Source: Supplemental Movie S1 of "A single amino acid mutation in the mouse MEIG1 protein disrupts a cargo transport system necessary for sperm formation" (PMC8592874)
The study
MEIG1 is a germ-cell protein that binds a partner, PACRG. Earlier in vitro work pointed to four surface amino acids of MEIG1, particularly tyrosine 68 (Y68), as mediating this binding. The authors used CRISPR/Cas9 to replace Y68 with alanine in mice (MEIG1 Y68A) and examined the males' fertility, sperm and testes.

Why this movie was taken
It is part of the basic examination of sperm from the mutant, alongside a companion movie from a control mouse at the same dilution. The sample is from a MEIG1 Y68A mutant mouse. For sperm analysis, the paper describes cutting open the cauda epididymis in warm (37 °C) phosphate-buffered saline so that sperm can leave the tissue. The view is transmitted light with no fluorescent marker, so colours and bright halos are optical and do not report any protein. The frames shown have a single panel, with no labels, clock or scale bar; frame interval and magnification are not stated.

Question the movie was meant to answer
What are the number, shape and motility of sperm from a MEIG1 Y68A male?

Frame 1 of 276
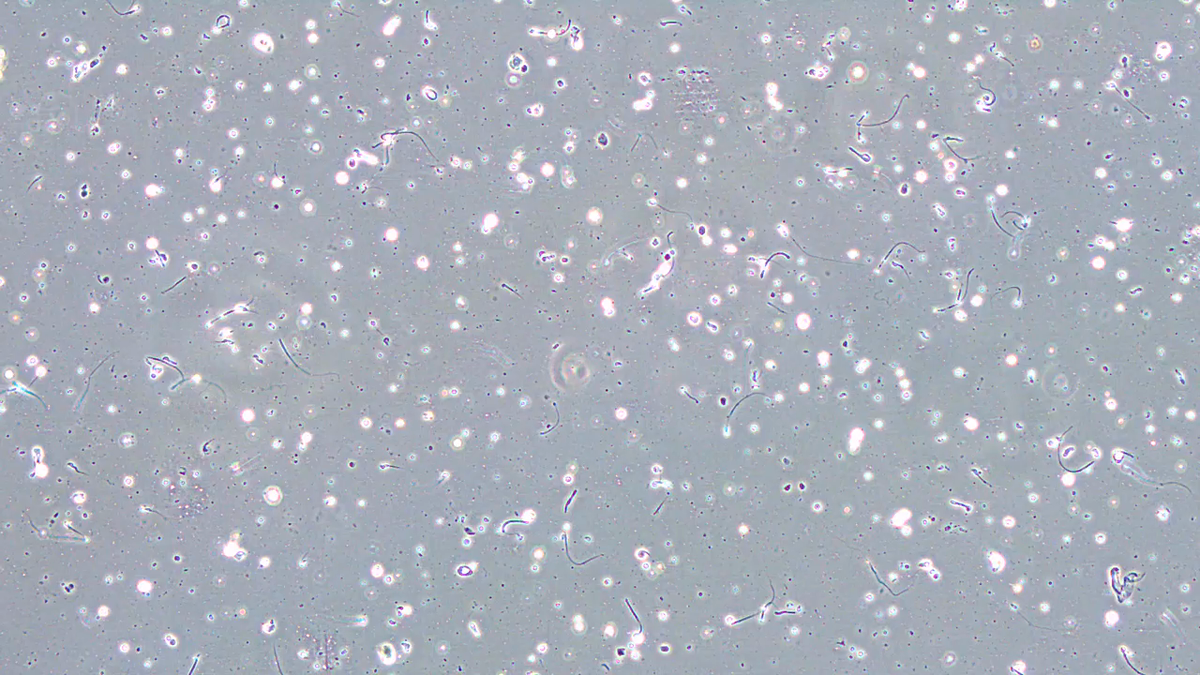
This fluid should hold mature sperm released from the cauda epididymis. A normal mouse sperm has a hooked head and one long flagellum, in which mitochondria wrap the midpiece and dynein motors slide the axoneme's microtubules to produce a travelling bend. That flagellum is built earlier, in the testis, as round spermatids elongate. Earlier work places MEIG1 and PACRG at the manchette, a temporary microtubule skirt around the spermatid nucleus, where they are thought to help deliver cargo for tail assembly. Replacing Y68 tests whether this one contact residue matters in the animal: if binding fails, sperm should be few, misshapen and poorly motile.

The sample already looks like the product of failed spermiogenesis. Only scattered cells have recognisable tails, and many of these are short, thick, sharply bent or end in a rounded, bright mass rather than a clear hooked head. Short rods without an obvious head are probably broken or stunted flagella. Round refractile bodies far outnumber sperm; they may be shed germ cells, residual cytoplasm or tissue droplets, which phase-type contrast cannot separate. A few long, thin tails show that assembly is not blocked in every cell. One still cannot show whether any flagellum beats, and sparseness needs the control at equal dilution.

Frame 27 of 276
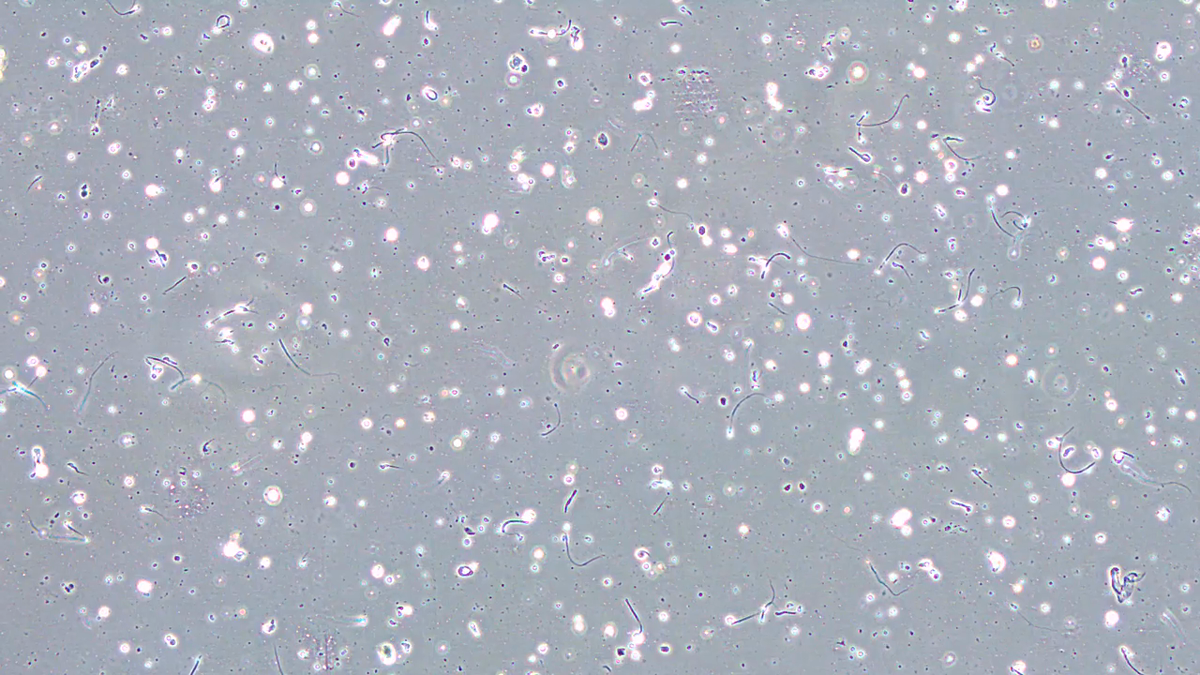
The mutant sperm are not swimming, and their flagella show no beat. Each recognisable tail keeps its bend across this interval, including the long, thin ones that looked closest to normal; at most, a few loose cells and specks begin a very slow shift. The first dozen or so frames are almost the same repeated image, so only the second half of the interval really tests motility. Live mouse sperm typically beat several times a second, so the curves are probably static deformations rather than waves caught mid-stroke.

Stillness alone does not prove a bad tail, though. In the companion recording of dense, hook-headed sperm, most likely the control, many cells lashing their tails are stuck by the head, yet others lie fixed. What stands out here is that no cell at all is beating.

Tail length alone evidently does not provide motility here. The longer flagella may contain disordered axonemes or accessory structures, as expected if MEIG1–PACRG cargo delivery failed at the manchette, but dead or ATP-depleted cells would look just as still. Transmitted light cannot separate these. With the frame interval unknown, very slow or rare beating remains possible.

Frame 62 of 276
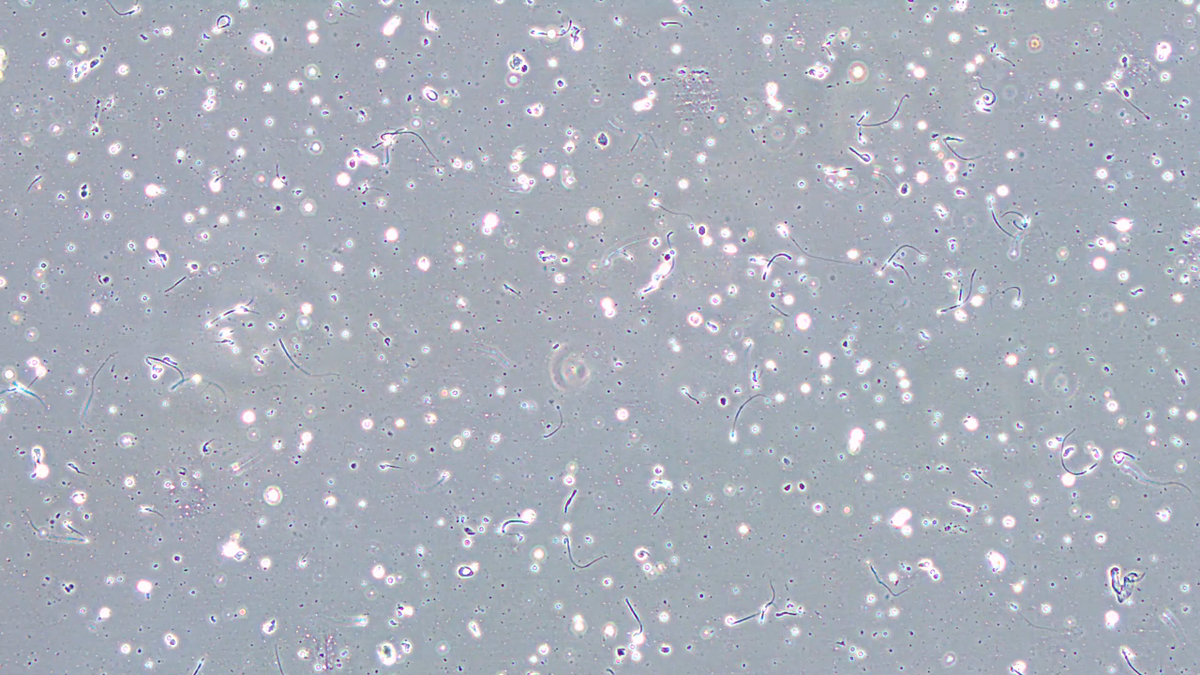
The mutant sperm remain immotile: no flagellum starts a beat, and no head rocks or swims forward. The long, thin tails and the short, thick ones keep their shapes at every moment. Beating tails would have to be caught in the same phase each time to look this way, so missed strokes are now a weaker explanation.

The fluid itself is not still. Small free particles and many of the round bodies creep in one shared direction, while other bodies and many sperm stay fixed, so part of the material is stuck to the glass and the rest is carried by a slow flow. A smoothly curved sperm with a rounded bright end goes with it: that end shifts about half its own width. The steady, one-way flow makes a useful test, because a cell that moves only as the fluid does adds no stroke of its own.

Adhesion could hold fixed sperm in place but would not normally freeze a whole tail, and it does not apply to the drifting ones. The flagella therefore probably generate no effective dynein-driven bending, whether because they were built wrongly or because the cells are dead or short of ATP; this view cannot tell which.

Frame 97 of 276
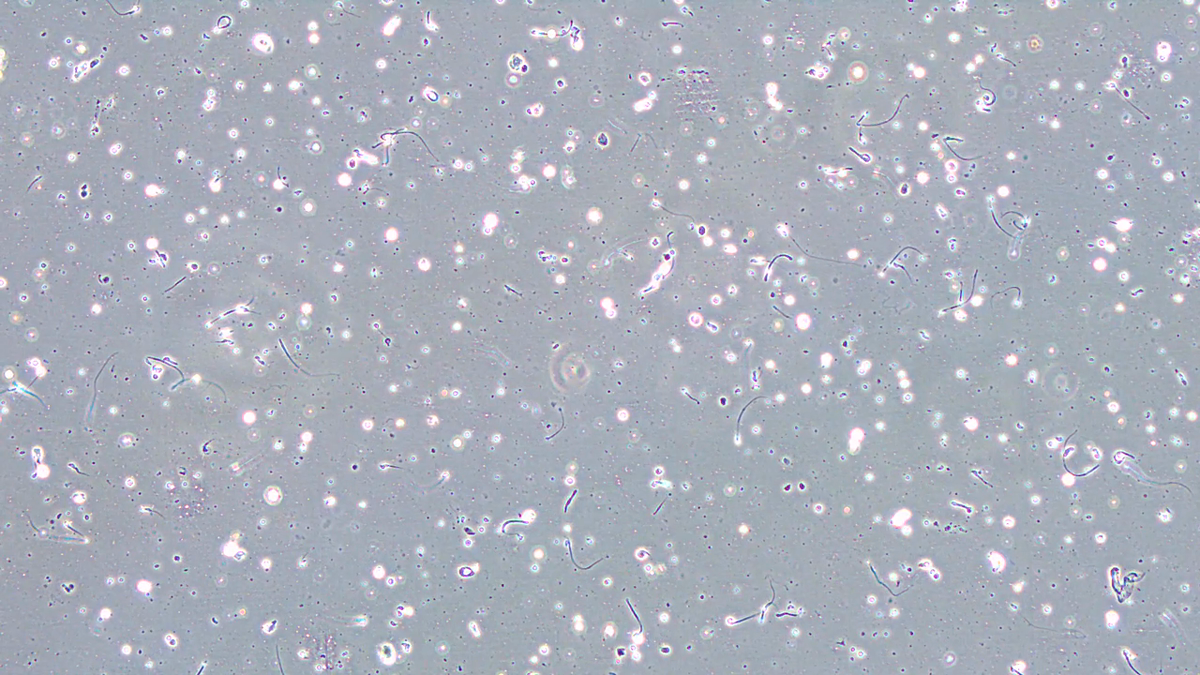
The mutant sperm show no sign of motility: no flagellum begins to bend, no head rocks, and no swimmer enters from outside the field. The short, thick tails hold their kinks. The smoothly curved sperm with the rounded bright end, among the more normal-looking cells here, keeps an arc but is not in the same place: its bright end has crept on by a little over half its own width, at the same slow pace and in the same direction as the drifting specks and loose round bodies. It is being carried rather than swimming.

The longer stillness of the tails makes a brief pause less likely, since individual sperm can stop and restart but would not be expected to do so all together. It also bears on number: with no sperm swimming in or out, the few tailed cells are a stable sample of this field, although only a control at equal dilution can show how severe the shortage is. The defect therefore probably affects both how many flagella are completed and whether the completed ones work, consistent with failed MEIG1–PACRG cargo delivery. Cell death or lack of ATP remains an alternative for the lost motility.

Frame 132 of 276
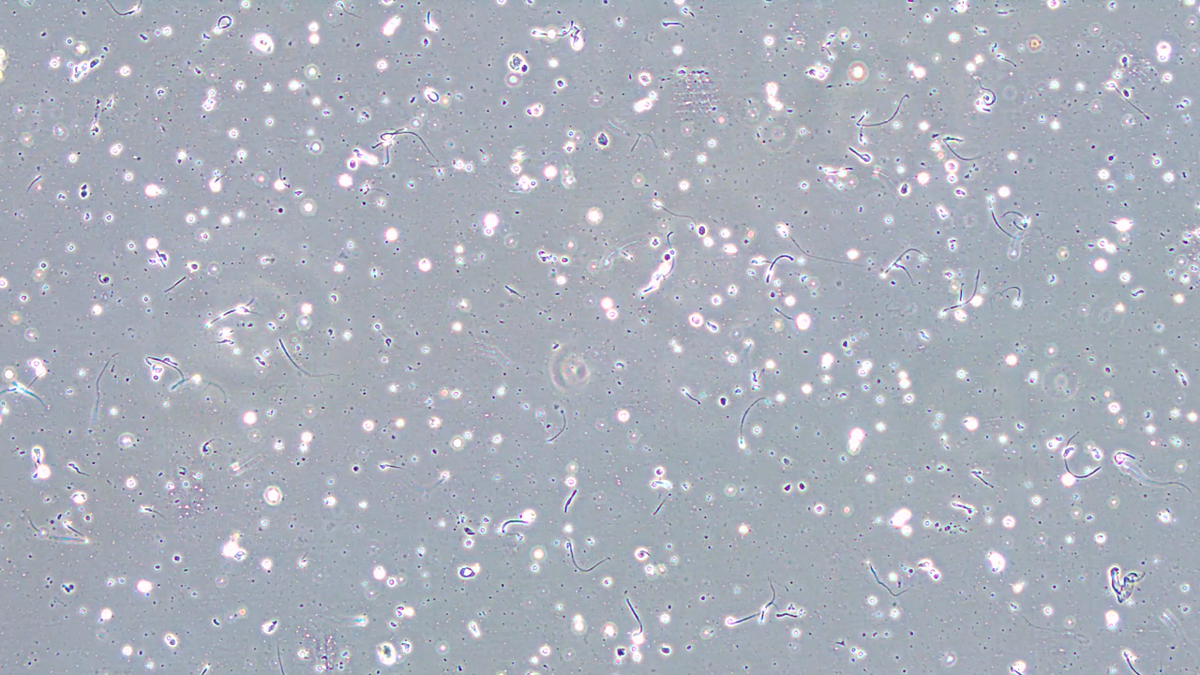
The mutant sperm remain immotile, while the slow flow goes on turning those that are not firmly attached. The smoothly curved sperm noted earlier is the clearest case: its rounded, bright end sweeps on by about two thirds of its own width while its far tail end moves much less, so the cell is swinging round as it is carried. It is not alone. A U-shaped long tail, a long arched sperm, a thin tail lying partly out of focus and a short curved tail are all shifting or turning slowly with it, in the same general direction as the free specks and many of the round bodies.

These are not beats, which would bend a flagellum back and forth and send a wave along it. Every shift is slow, one-way and aligned with the flow, and the cells fixed to the glass do not stir. The drifting sperm are at least partly free, so adhesion is a poor reason for their tails not to beat.

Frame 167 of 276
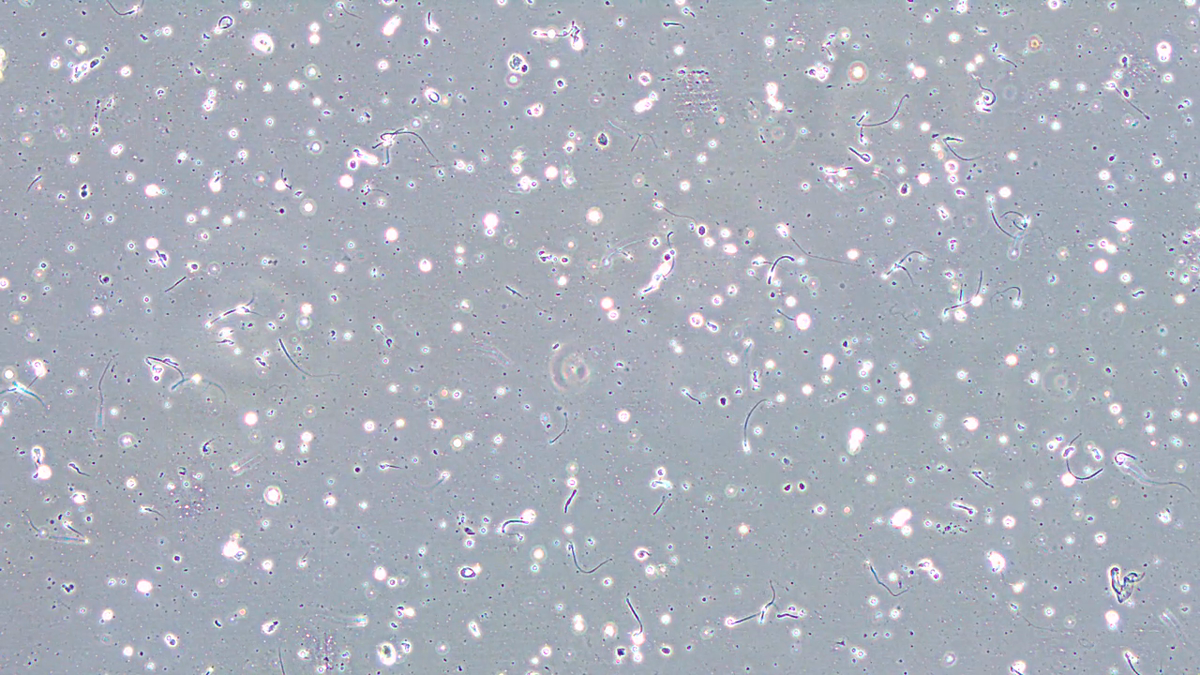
The mutant sperm still do not beat or swim. The short, thick tails fixed to the glass keep their kinks, and most long tails keep their curves. The loose cells go on being turned by the flow: the curved sperm's bright end moves on by about half its own width without swinging back, and the U-shaped long tail and the arched sperm shift in the same direction.

One long sperm caught among stuck round bodies is also beginning to fold near its bright end. The fold is slow and in the direction of the flow, so it is probably the fluid pushing on a tail that is held in the middle. A working axoneme would instead alternate dynein activity between opposite sides of the flagellum and bend it back and forth.

The drifting cells are thus partly free yet make no wave, so their flagella are probably faulty or unpowered rather than just stuck. Their fairly long tails again suggest that outgrowth can proceed without producing a working motor, but cell death or ATP loss would look the same.

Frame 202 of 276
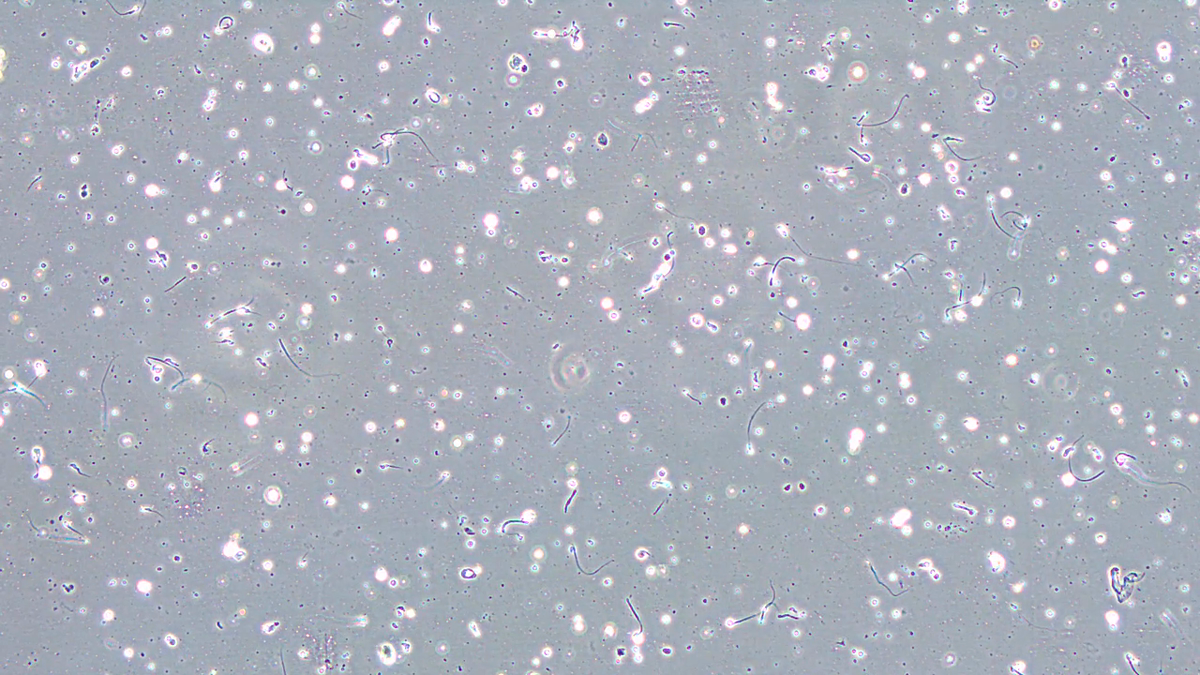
The mutant sperm still produce no flagellar wave and do not swim. The short, thick tails fixed to the glass keep their kinks, and most long tails look unchanged. The curved sperm noted earlier moves on at its bright end by about half that end's width, in the same direction as before. The long sperm caught among stuck bodies is now sharply folded at its bright end. A short curved tail that is drifting at about the speed of the free specks now looks straighter; the change is slow, so it is better explained by a curved, stiff tail turning over in the fluid than by dynein-driven bending.

The flow continues as before, carrying specks and many loose round bodies past others that stay fixed. This favours passive transport of partly attached or free cells. Such cells can be moved by the fluid but add no stroke of their own, so adhesion alone explains the immotility poorly. Faulty axonemes, cell death and lack of ATP all remain possible causes.

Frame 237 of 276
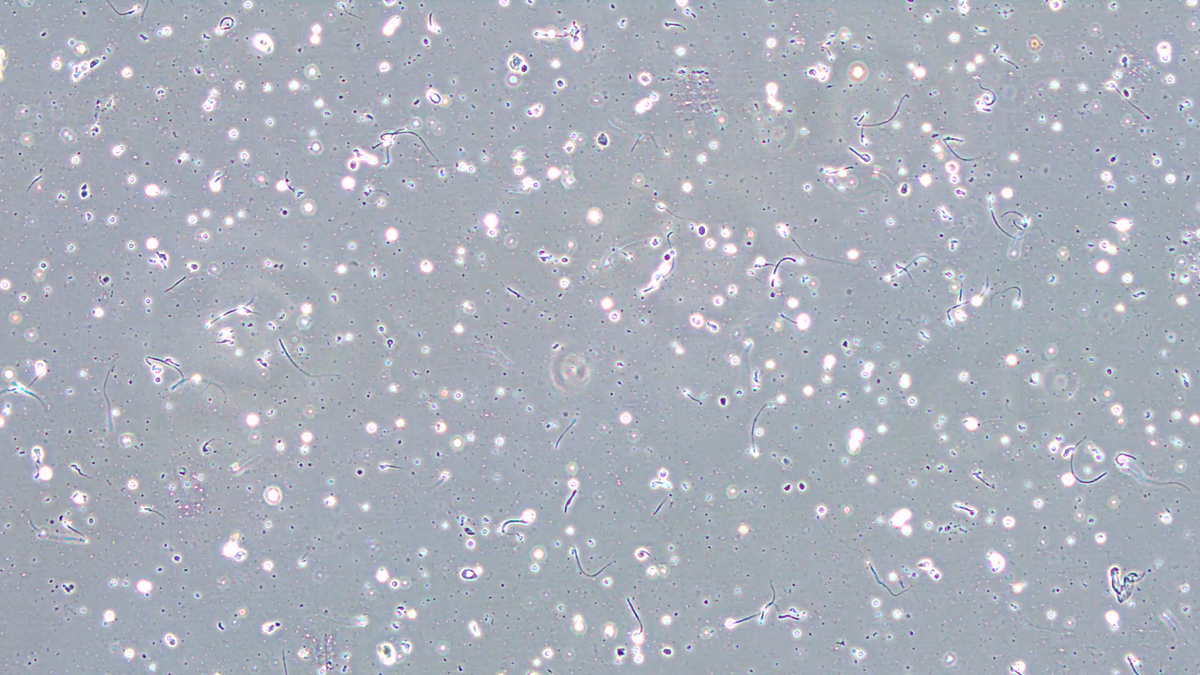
The mutant sperm still show no beat and make no progress of their own. The kinked short tails and most long tails that are fixed hold the same shapes. Among the loose cells, the curved sperm moves on by about half the width of its bright end and its arc is slowly opening; the arched sperm flattens as it turns and now crosses a neighbouring tail; and the short drifting tail has become almost straight. Each change is slow and one-way, with the flow and never swinging back, so it continues to favour passive drift and turning over dynein-driven bending.

The continued absence of a wave across tails of such different lengths and shapes suggests that motility is lost even where the flagellum has grown out. Probably the axonemes or accessory structures are faulty, as expected if Y68 is needed for MEIG1 to work with PACRG in tail assembly. That remains an inference: transmitted light does not show internal tail structure, and death or lack of ATP would also give still tails.

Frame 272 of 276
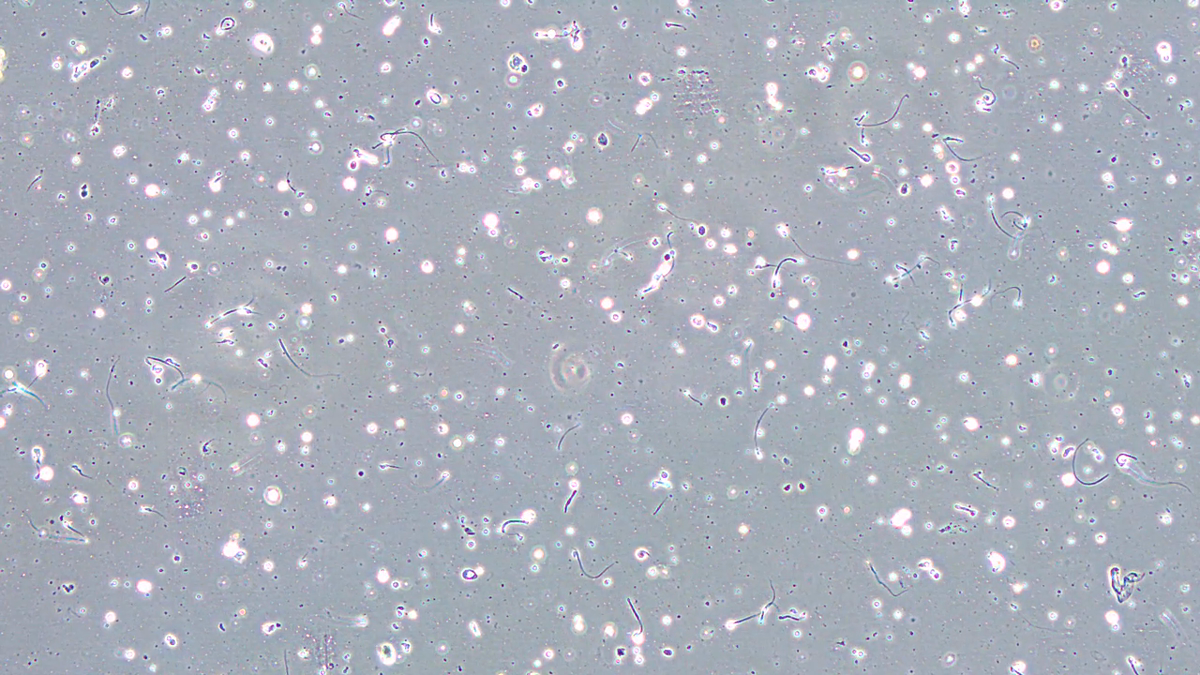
The mutant sperm remain immotile to nearly the end of the movie: no flagellum sends a wave, and no cell swims. The curved sperm moves on at its usual pace, about half the width of its bright end, with the far tail end again moving less, so the flow is both carrying and turning it. The short drifting tail, which had become almost straight, now curves the opposite way. A beating tail could also reverse its bend, but this one took most of the movie to do so, once, while drifting with the specks. A stiff curved tail rolling over in the flow explains it better, since its curve would look flat edge-on and then mirrored.

In this field, then, tailed sperm are few, many are short, kinked or poorly headed, and none shows effective motility. Together these defects fit failed spermiogenesis, and so fit Y68 being needed for MEIG1 to work with PACRG in building the tail. The movie does not show that binding is lost, and still tails alone cannot exclude death or lack of ATP. The companion recording that is probably the control contains many more sperm, a good part of them beating, so sperm can evidently move when prepared and filmed in a similar way.

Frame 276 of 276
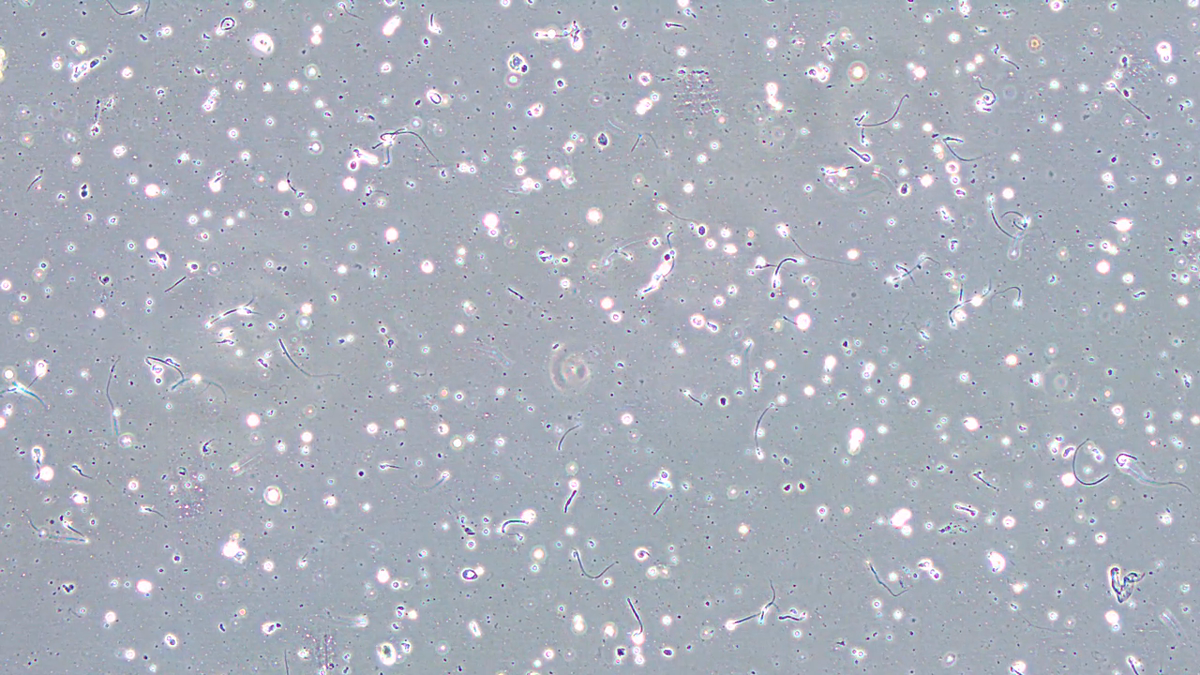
The mutant sperm end the movie without having beaten or swum. Across these last consecutive frames every tail, whether long and thin or short and kinked, holds its bend. The curved sperm shifts by no more than about a tenth of its bright end's width, which is what its slow drift predicts for so few frames and far less than a stroke would produce.

Because these frames follow one another directly, a beat hidden between widely spaced samples is now less likely, although the frame interval is unknown. The movie's answer is therefore few tailed sperm, many of them misshapen, and no effective motility in this field. This is what would be expected if Y68 is needed for MEIG1 to work with PACRG during tail assembly. Cell death or ATP loss is still not excluded, and the lost binding itself needs biochemical evidence.

